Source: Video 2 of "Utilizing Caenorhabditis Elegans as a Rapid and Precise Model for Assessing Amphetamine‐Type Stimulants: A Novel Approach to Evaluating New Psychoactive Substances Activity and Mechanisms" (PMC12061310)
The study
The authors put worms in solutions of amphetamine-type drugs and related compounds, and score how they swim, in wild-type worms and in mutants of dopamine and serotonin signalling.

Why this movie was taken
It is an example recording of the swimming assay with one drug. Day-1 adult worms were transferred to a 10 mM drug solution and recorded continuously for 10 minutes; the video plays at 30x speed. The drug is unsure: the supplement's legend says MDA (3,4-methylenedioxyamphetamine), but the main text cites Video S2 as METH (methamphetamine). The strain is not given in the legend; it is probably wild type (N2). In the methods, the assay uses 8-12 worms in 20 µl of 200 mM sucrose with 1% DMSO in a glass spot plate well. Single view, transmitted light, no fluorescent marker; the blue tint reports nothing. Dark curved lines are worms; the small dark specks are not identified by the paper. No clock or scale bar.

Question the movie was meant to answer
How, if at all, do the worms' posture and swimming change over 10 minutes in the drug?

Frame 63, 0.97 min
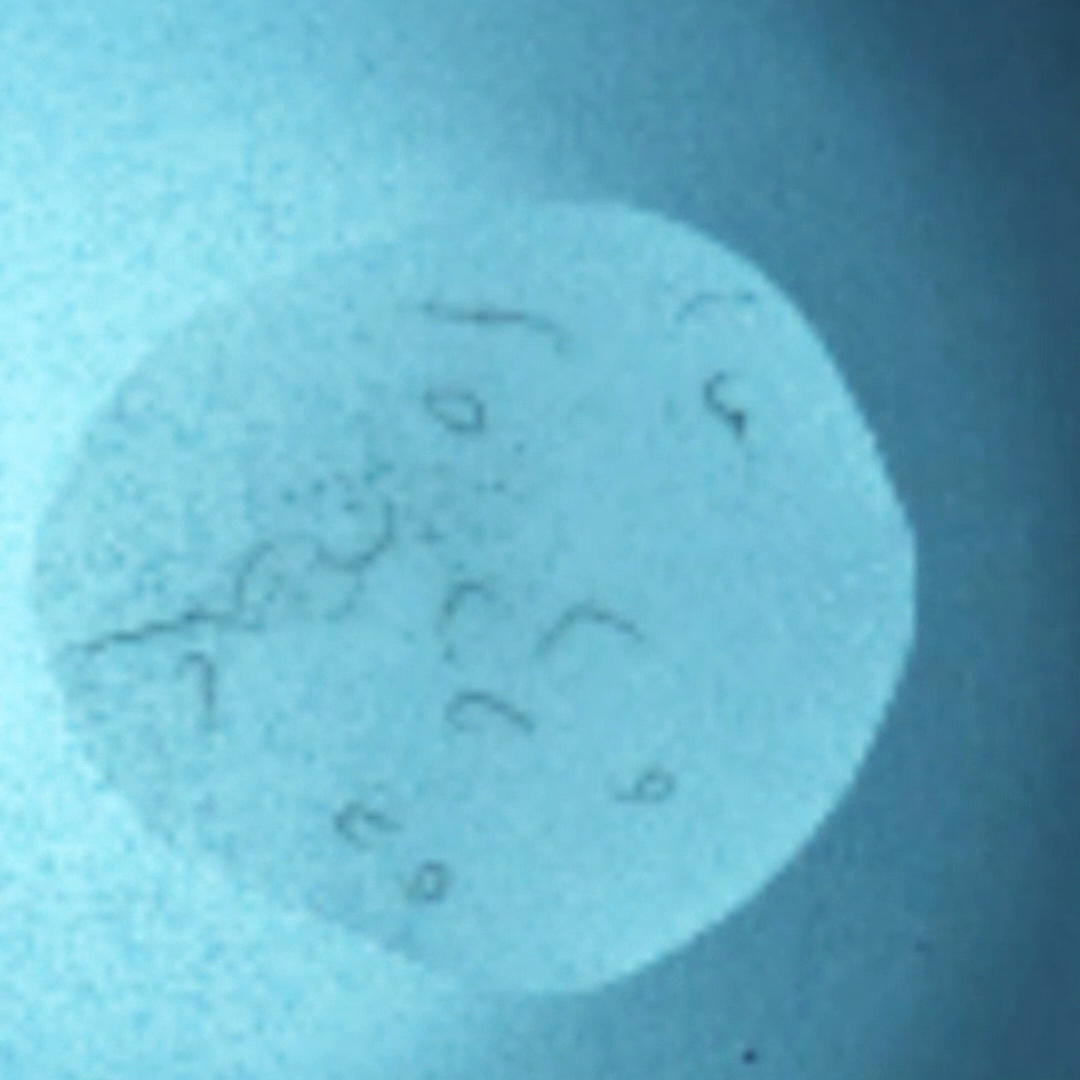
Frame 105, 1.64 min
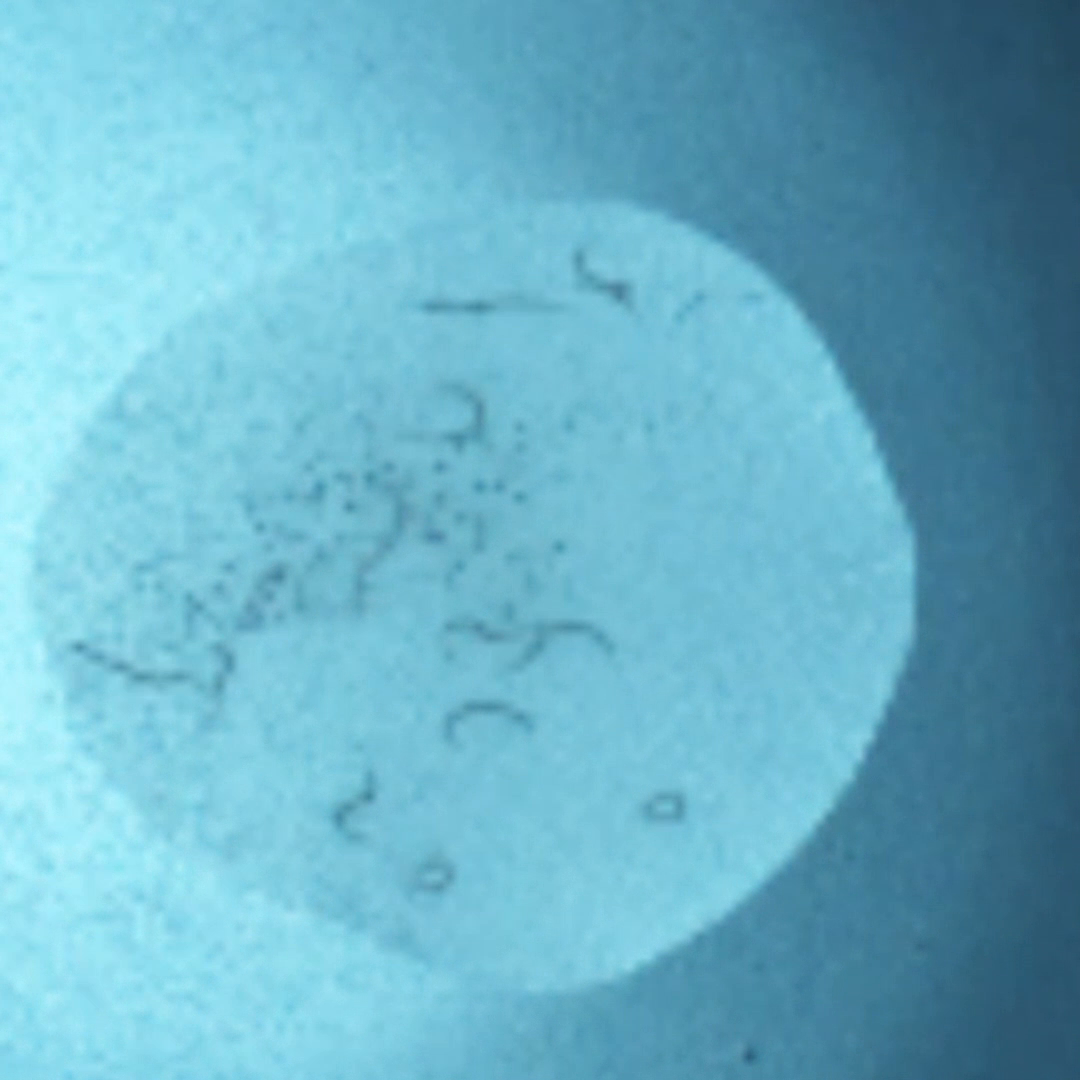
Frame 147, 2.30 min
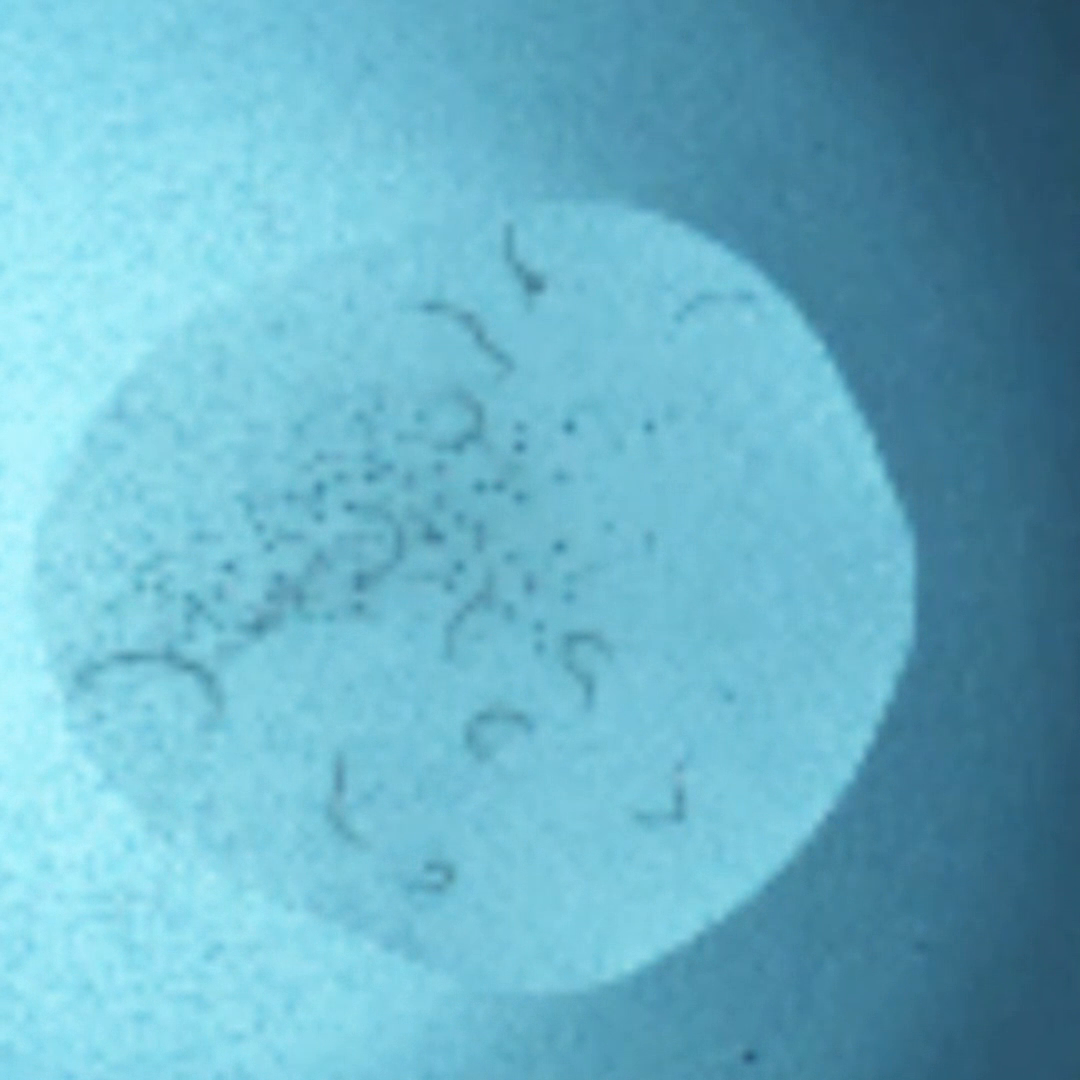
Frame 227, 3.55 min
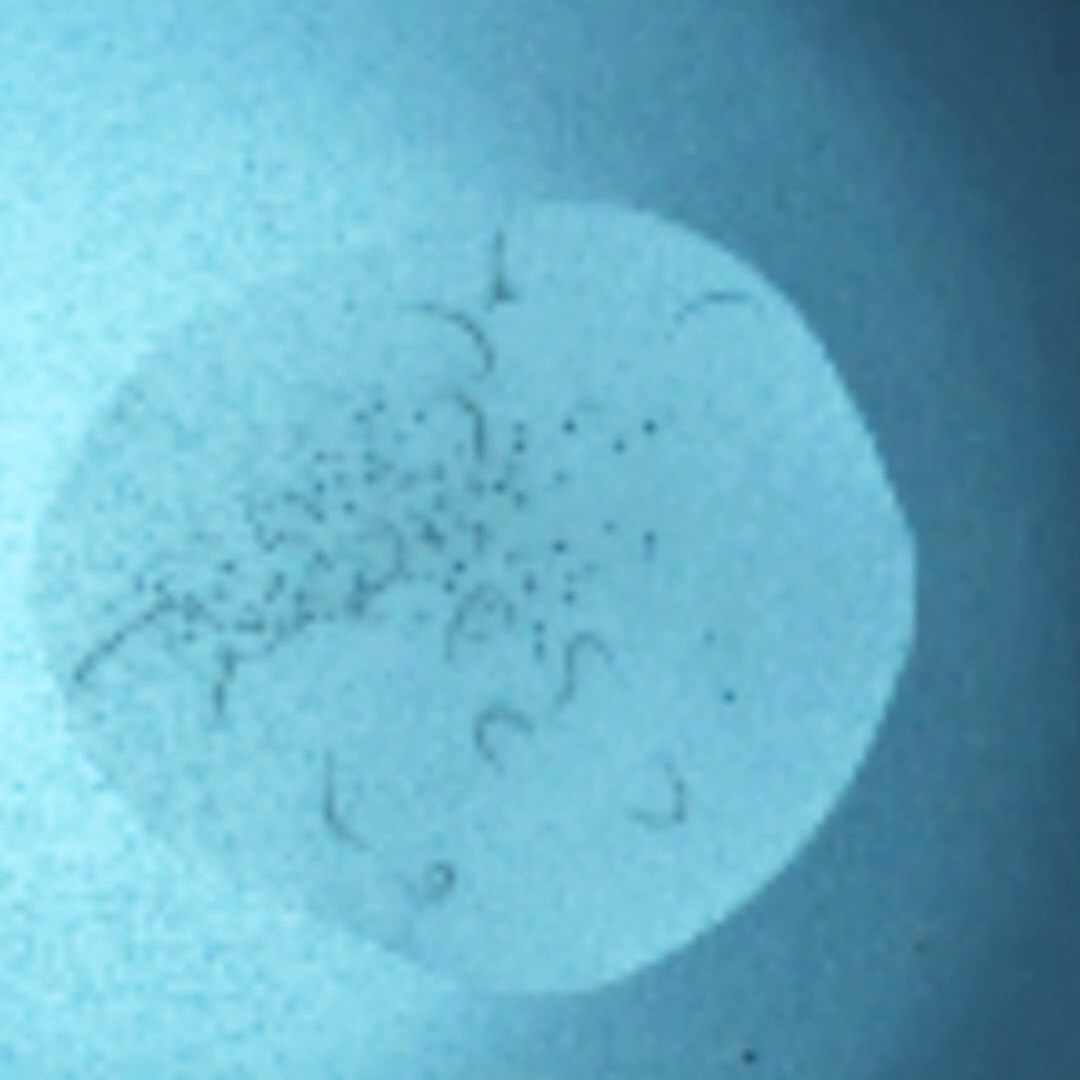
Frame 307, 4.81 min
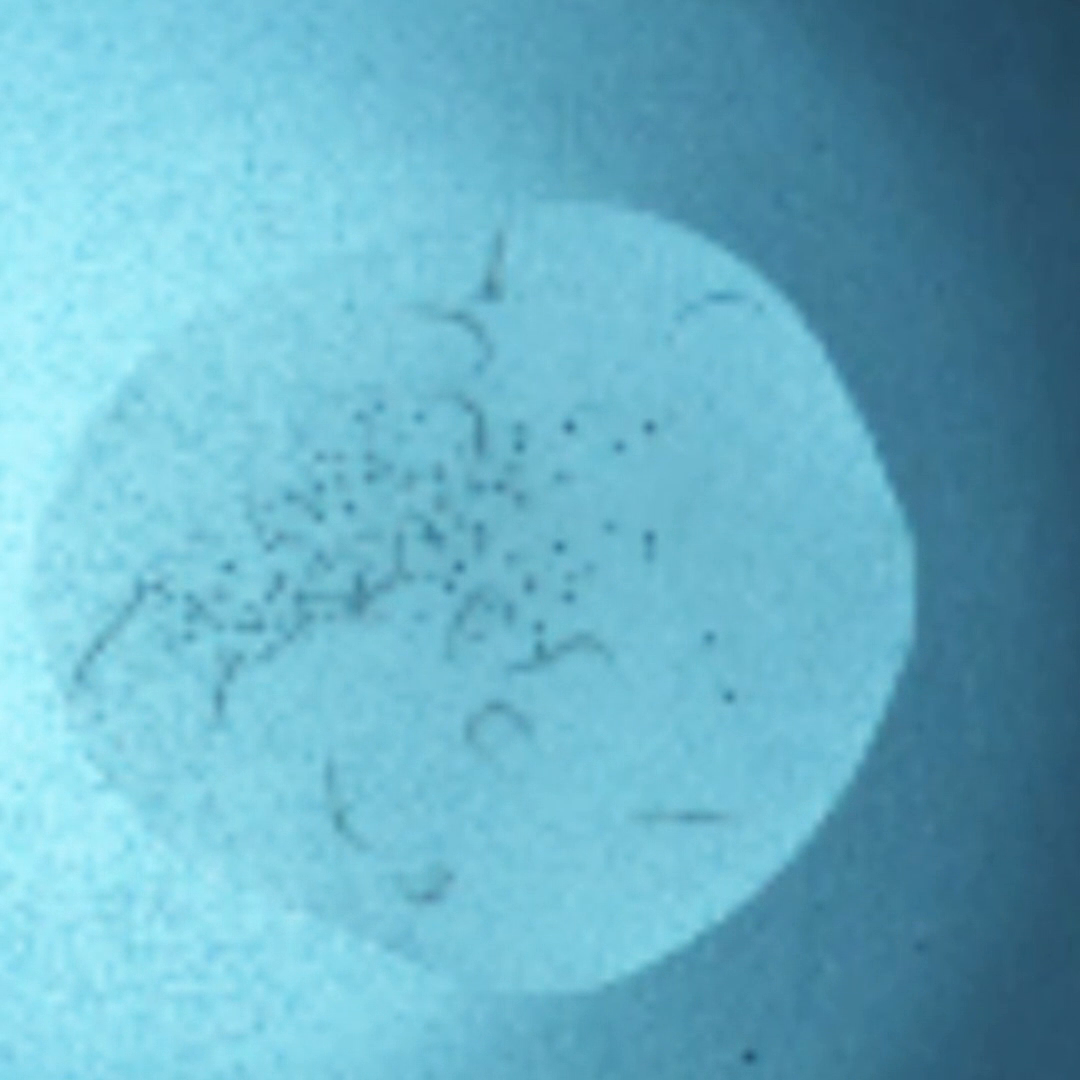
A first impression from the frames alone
Specks start later the farther they lie from the cloud core. Frames: the first faint specks are left of and near the centre at about 0.85 min. The right flank is bare at 1.13, shows its first faint spots at 1.4-1.6, and gains more at 2.0-2.6. One isolated far speck is only a hint at 2.00 and dark by 2.56. A second isolated speck nearby first shows at about 3.13 and is full only by about 4.6. Each darkens in place. Inference: this staggered outward onset looks like spreading nucleation or growth, for example of drug base, salt or a material released into the liquid, rather than one focus change or one settling event. The notes describe gradual darkening but not this spatial order.

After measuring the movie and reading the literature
Specks form in worm drop, later toward right
About a minute after worms were put into one drug drop, many tiny fixed specks darkened where the worms had been laid down, and the six measurable specks farthest to the right all started later than the other eighteen, probably because something was coming out of solution.

The deciding tests, a wormless drop, a vehicle drop and a close view of one speck, do not exist in this data set. What follows is one drop and 24 cleanly measurable specks.

The specks and a lag are real, but the order is a one-sided drift, not a proven outward front. All six specks on the far right began after all eighteen others (1.60-2.89 min against at most 1.45), though I set that dividing line after seeing the data.

This is not an imaging effect. A speck outside the drop holds its contrast from 0.63 min, and no new spot appeared beyond the drop. Four of four tracked specks stay within about two pixels. Specks take about a minute to darken and then level off. Frames 1-5, which already show specks, are spliced from later.

Onset rises with distance from the cloud (Spearman 0.66; right flank 0.83). Several results oppose a radial front. The core and left flank show no significant order, and the trend fades at the highest threshold. Completion times are not ordered. Distance and left-to-right position cannot be told apart. Of the two isolated specks, the farther began a minute earlier.

The cause is inferred. The cloud lies along the strip where the pick laid the worms (13.7 units from them, against 24.1 for drop pixels), but onset follows distance from those worms only weakly. The Methods say all drugs were in basic form, diluted from DMSO into sucrose. Something probably came out of solution: drug base, a carbonate, or a salt with carried-over plate medium. Near blur size, the specks could also be bubbles or clumps. Eggs are unlikely for the isolated pair: darkening is gradual and no detected worm came within 8 units after 0.47 min.

None of three sister swimming movies (AMPH, METH, MDMA) shows a cloud. MDA on agar shows no net gain of specks. Solubility, a dirtier transfer or chance would all fit.

Figure 1 plots paralysis only; searched passages of paper and supplement do not mention specks. The nearest paper I opened already reports compounds precipitating in worm medium and crystallising in worms. What is left is a time course in one drop. If the specks are drug, the dissolved dose could be below 10 mM; that is untested.

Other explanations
1. Self-propagating front (specks seeding specks), about 10%. For: 6 of 6 rightmost specks late; right flank about 0.8. Against: no order in core or on left; farther of the far pair is earlier. 2. No front: patchy residue or supersaturation with scattered onsets, about 55% as cause of the lag. For: scatter, reversed pair, cloud on the deposit strip. Against: neighbours alike (p=0.034), which fits either patches or a drift. 3. Gas bubbles on glass, about 10%. For: round, fixed. Against: those traced neither leave nor keep growing after about 4 min. 4. Eggs laid in the drug, about 5%. For: blur does not exclude the size. Against: gradual darkening; after 0.47 min no detected worm came within 8 u (40 px) of either far speck before its half-time; no such check was done in the crowded core. 5. Settling or aggregating bacteria or debris, about 12%. For: on deposit strip. Against: no sideways drift in 4 of 4. 6. Focus, exposure or codec, under 3%: static specks constant. 7. Dust or condensation, about 2%: none beyond the drop.

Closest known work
Nearest opened: PMC6718421. Same: compounds in C. elegans assays crystallise or form spheres in worms, and 17 tested molecules precipitate in the medium. Differs: other compounds, 48 h, no time or place of onset. Left as new: only the time course and one-sided order in one drop. PMC3411251 (opened): swimming paralysis in sucrose water; no speck passage returned. PMC11722301 (opened): 400 mM sorbitol stops egg laying at once; higher osmolarity than here. PMC11840799 (abstract only): imaging of ibuprofen phase separation and crystallisation. No paper on MDA base precipitating in such a drop came up.

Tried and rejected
Focus or exposure and dust beyond the drop. Far pair alone driving the order: right flank survives without it at thresholds 4-6 and at 50%, not at threshold 7. Frame-17 worm positions as predictor: none. Radial rather than rightward order: not separable in 24 specks. Logistic fits hit bounds, so threshold crossings were used. Frames 1-5 excluded as spliced. Automatic new-spot counts in AMPH, METH and MDMA swimming (12, 23, 17 v 45) fall on rims, scratches and worms with many more lost spots, so absence rests on difference maps and sheets. CORRECTION: my first draft called the agar movie MDMA; it is Video 6, MDA.

